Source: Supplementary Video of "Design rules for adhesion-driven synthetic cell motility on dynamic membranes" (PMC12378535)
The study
The authors use giant unilamellar vesicles (GUVs) as cell-free synthetic cells on supported lipid bilayers (SLBs). GUVs carry the photoswitchable protein iLID and the SLB carries its partner nano; iLID binds nano under blue light and binds it more weakly in the dark. They vary the amount of Ni-NTA lipid (DGS-NTA), which sets the density of each protein and, on the SLB, its lateral mobility.

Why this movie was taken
It tests illumination of only part of a GUV. It appears to show a deflated iLID-GUV (0.25% DGS-NTA) on a nano-coated SLB with 10% DGS-NTA (high density, low mobility), imaged by confocal microscopy at the plane where the GUV meets the SLB. Green is probably the GUV membrane dye DiD; the colour code is not stated. The red square marks the region given blue light. Single panel; printed clock 0 to about 302 s, 234 frames, about 1.3 s apart. Scale bar 10 µm.

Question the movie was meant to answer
What happens, if anything, to the GUV's contact area and position inside and outside the illuminated region over time?

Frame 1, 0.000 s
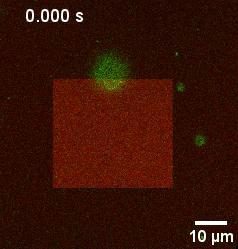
The synthetic cell is a deflated lipid vesicle whose spare membrane lets it fluctuate and flatten. iLID is anchored sparsely on its surface through Ni-NTA lipids, and the supported bilayer below carries nano at high density and low mobility. In blue light, iLID's LOV domain undocks its C-terminal helix and exposes the peptide that nano binds. From other work, the affinity rises many-fold, and in the dark the pair reverts with a half-time of about 20 s [PMC10793642]. Each bond gains energy as membrane joins the contact, while bending and tension resist spreading. With only one side lit, the vesicle could adhere and spread there, shifting toward the light. Activated iLID could blur that asymmetry: on other vesicles a Ni-NTA-anchored protein diffuses at about 2-4 µm²/s, faster at lower Ni-NTA content [PMC4625048], enough to cross a vesicle this size before it reverts. The slow nano should instead hold bonds near where they form.

At time zero the vesicle straddles the border of the lit region, with roughly a third of its footprint inside. Its membrane signal, probably DiD, forms a hazy patch about 11 µm across at half brightness, with no sharp rim, which fits a loosely resting, undulating membrane rather than a tight adhesion disc, although slight defocus would look similar. The lit and unlit parts show no clear difference in adhesion yet. Two much smaller membrane bodies, probably small vesicles, lie outside the light and may serve as rough position references.

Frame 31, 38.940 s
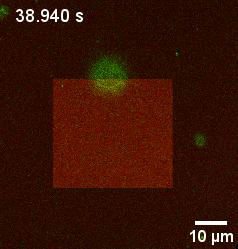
The vesicle is edging into the light, as if its lit side has begun to gain grip. Its footprint stays about 11 µm wide, swelling briefly near 35 s, but its centre creeps roughly 0.6 µm further into the illuminated region, with the leading edge advancing and the unlit edge retreating, so the lit share rises from about a third to nearly 40%. This is translation more than spreading. Probably new iLID-nano bonds form preferentially on the lit side and the few dark-side contacts yield, letting the body follow. However, a loosely held vesicle this size could wander this far by thermal motion in 39 s, so light guidance is not yet proven. The rim is still diffuse, with no clear tight adhesion disc.

One small vesicle near the region's corner fades out between about 8 and 14 s, so it was not a reliable reference. The other, outside the light, holds its place, arguing against stage drift.

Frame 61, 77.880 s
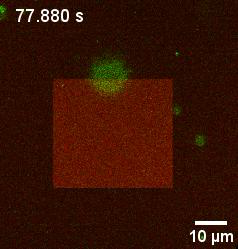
The vesicle has nearly stalled astride the light border, keeping the ground it gained but neither spreading nor moving steadily further in. About 40% of its footprint remains lit and its width stays near 11 µm, while its outline shifts by only a fraction of a micrometre back and forth, no more than membrane undulation would give. From other work, iLID switches within seconds of blue light, so activation itself is unlikely to be the slow step. More probably the sparse iLID supplies too few bonds to pull in new membrane, and slow-moving nano keeps the bonds that do form from gathering quickly into a dense patch. This pause weakens the earlier suggestion of steady light-guided creep, though weak anchoring on the lit side could still be holding the vesicle. The diffuse rim still shows no tight adhesion disc.

Another small membrane body, probably a vesicle drifting down into the focal plane, appears just outside another edge of the lit region from about 65 s and brightens. Its arrival alone does not show light-driven capture.

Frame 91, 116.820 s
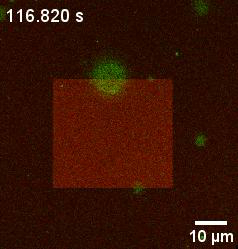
The vesicle stays astride the light border, and almost 40 s more of local blue light has not widened its contact and has drawn it in by no more than about 0.3 µm. Its centre steps about 0.6 µm into the light by about 97 s and then gives half of that back, leaving roughly 45% of its footprint lit. Its width varies around 11 µm by about half a micrometre, with no trend that would mark retraction or tightening. If lit-side bonds were accumulating, the vesicle should flatten and gain area there, and it does not. Probably the sparse iLID provides just enough bonds to hold the membrane, or the vesicle simply rests there under gravity.

The small body at the region's side edge moves just into the light by about 88-91 s, then is gone by about 94 s, so illumination did not capture it. Another settles across the opposite border from about 97 s and stays, but a hazy body also brightens in the dark, far from the region. Small vesicles therefore reach this plane with or without light.

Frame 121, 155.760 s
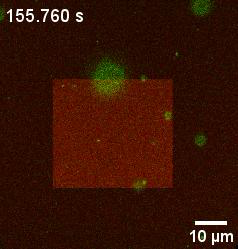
The large vesicle still straddles the light border without building a wider adhesion zone: its footprint stays near 11 µm, 45-50% of it is lit, and it gains about 0.3 µm toward the light while sliding about 0.4 µm along the border. After more than two and a half minutes, slow iLID photoactivation is an unlikely explanation. Too few bonds per membrane area, with dense nano unable to gather them quickly, remains the better guess.

Smaller membrane bodies, probably vesicles, are now lingering along the lit edges. One reaches the border right beside the large vesicle, clear by about 125 s, wanders just outside, almost fades near 140 s, then returns about 3 µm closer to it. Another appears just inside the side edge by about 127 s, wanders to the border and returns inside, brighter, by 156 s. The one at the opposite border moves about 2 µm inward by 139 s, then slips half-way back. They may be weakly tethered by iLID-nano bonds, but their wandering argues against firm anchoring. A vesicle far from the light also becomes larger and brighter at this plane, while another dark one keeps its place, so settling under gravity could explain these arrivals without light-driven capture.

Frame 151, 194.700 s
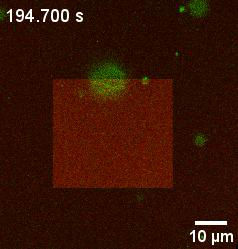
The large vesicle is settling slightly flatter and a little further into the light, but without a clear adhesion front. Its footprint widens from just under 11 µm to nearly 11.5 µm, about a tenth more area, and roughly half of it is now lit. The broadening comes mostly between about 160 and 175 s and then holds with some fluctuation, and it shows in both halves, along the border and across it. Weak iLID-nano bonds may be flattening the lit membrane, with the fluid vesicle sharing the slack across the border. Because the footprint has varied by a similar amount before, settling or undulation remains possible.

The small vesicles weaken my earlier suggestion of tethering. The one inside the side edge fades out by about 175 s, another deeper in the lit region brightens near 164 s and is gone by about 180 s, and the one at the opposite border drifts about 3 µm into the dark and dims. Another appears in the light beside the large vesicle around 188 s and is dim by 195 s. Only one, straddling the border beside the large vesicle, persists, while an unlit vesicle holds its place just as well. Light alone therefore does not secure them.

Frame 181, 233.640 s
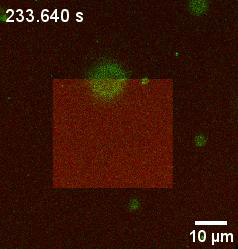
The large vesicle keeps widening slowly and edging into the light, so the flattening that began around 165 s has not reversed. Its footprint grows from about 11.4 to nearly 12 µm across, close to a tenth more area, its centre moves about 0.3 µm inward, and its lit share rises to about 55%. The outline expands about equally on its lit and unlit sides, so the lit half shows no adhesion front of its own. Activated iLID may be spreading through the fluid membrane and adding bonds all round, but a vesicle slowly flattening under its own weight, or dropping slightly through the focal plane, would look the same. The unlit immobile vesicle keeps its size and brightness, which argues against a change of focus.

The smaller vesicles show no bias toward light. The one just beyond the opposite border drifts about 2-3 µm further into the dark, flickering in brightness before it becomes clearer, probably as it bobs and then settles to this plane. Others in the light beside the large vesicle come and go several times and none is clear at 234 s. The border-straddling vesicle stays put, as do unlit ones, so staying in place is not evidence of photoactivated binding.

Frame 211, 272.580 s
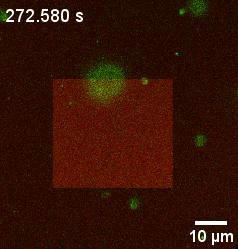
The large vesicle widens only slightly more as it shifts, so its contact is levelling off near 12 µm rather than spreading as an adhesion front. Its centre holds, slips back a little near 260 s and then steps in again, ending about 0.2 µm deeper, with the lit share at about 57%. A few lit-side iLID-nano bonds might bias such small steps, yet the vesicle also slides about 0.6 µm along the border, mostly between about 255 and 272 s, where light offers no gradient, so thermal wandering or slow flow could explain both. The persistently soft rim gives no sign of a dense bond patch on the lit side.

The small border-straddling vesicle keeps its place, now showing a clearer hollow rim. A faint body appears in the light by 273 s, but others appear in the dark: one beside a distant vesicle, seen on and off there before, brightens again from about 247 s, and another settles near the opposite border from about 260 s. Arrival still does not depend on light.

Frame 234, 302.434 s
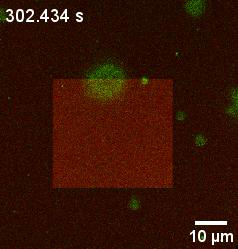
The large vesicle ends the recording still astride the light border, holding the broader footprint it reached over the last two minutes but adding nothing visible to it. It remains about 12 µm wide and 55-60% lit. Its centre slips back about 0.4 µm by 280 s and then recovers, so it ends about as deep in the light as before.

Over five minutes the vesicle gained about 2.4 µm toward the light and about 1 µm in width, nearly a fifth more area, shared by its lit and unlit sides. The shift is more persistent than its moment-to-moment jitter predicts, roughly 1 µm over this time, so a weak bias is plausible; slow flow could also supply it. Most likely, sparse iLID meeting slow nano forms too few bonds to drive a distinct lit-side adhesion zone, while activated iLID spread over the fluid membrane, or simple settling, could account for the even flattening.

The small vesicle lingering in the light disappears by about 275 s, as do two in the dark by about 288 and 297 s. Meanwhile, another settles just outside the region and a large one enters far from it, so light still shows no capturing effect.

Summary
Blue light should uncover iLID's nano-binding peptide on the lit part of the vesicle, and each bond formed would favour bringing more membrane into contact with the bilayer. Here iLID is sparse and nano is dense but slow. The deflated vesicle started with about a third of its soft, roughly 11 µm footprint in the light (0 s). It edged inward by about 0.6 µm by 39 s and by about 1.4 µm by 156 s, with no lasting change in width. From about 160 s it also flattened: its footprint grew to about 11.4 µm by 195 s and 12 µm by 234-273 s, then held to 302 s, leaving 55-60% lit. Net movement into the light was about 2.4 µm and the footprint gained nearly a fifth in area, shared by the lit and unlit sides. Smaller vesicles came and went in light and dark. Probably too few bonds formed to build a distinct lit-side adhesion zone. Activated iLID may also have diffused across the fluid membrane before reverting, since the iLID-nano pair has a dark half-time of about 20 s [PMC10793642] and Ni-NTA-anchored protein diffuses at several µm²/s on other vesicles [PMC4625048].

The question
The vesicle's contact area grows modestly and late, and not preferentially in the light. Its half-brightness width is about 11 µm from 0 to 156 s and about 12 µm from 234 to 302 s, with the lit and unlit sides each extending by 0.3-0.4 µm and no tight adhesion disc. An immobile unlit vesicle stays nearly constant in size and brightness, so a focus shift is unlikely to explain the growth. The position changes by about 2.4 µm into the light and 1.4 µm along the border. The inward shift exceeds the roughly 1 µm that the vesicle's own jitter predicts, so a weak bias is plausible. The movie therefore answers the question partly: it shows no local spreading confined to the light, but cannot separate weak guidance from flow, or bond-driven flattening from settling. It has one large vesicle on the border, no dark control, and an indistinct rim that hides true contact area.

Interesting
First, the drift along the border is shared but the inward drift is ambiguous. A large unlit vesicle, partly cut off by the frame, moves about 1.5 µm in the same along-border direction between 156 and 302 s, without a matching inward shift. However, a small vesicle at the opposite border moves about 6 µm in the test vesicle's inward direction, which for it means out of the light. Slow flow or wandering could explain much of this; confidence is moderate. Tracking many vesicles while placing the light on opposite sides would separate flow from guidance.

Second, the test vesicle widens evenly after about 160 s, while that large unlit vesicle keeps its width over the same time. If light caused the widening, activated iLID must have acted beyond the lit half. Confidence is low, because this is one vesicle against one smaller one. Switching the light off and on, with interference-contrast imaging of the membrane gap, would test it.

Third, small vesicles can stop moving in either condition. One unlit vesicle stays within about 0.2 µm for five minutes. One on the light border wanders by several micrometres, then stays fixed from about 188 s with a clearer rim, but one that drifted into the dark also becomes nearly stationary late in the movie. Residual dark-state binding or nonspecific sticking may hold them. Bilayers without nano, or imidazole to release the His-tagged proteins if they are anchored that way, would test this.

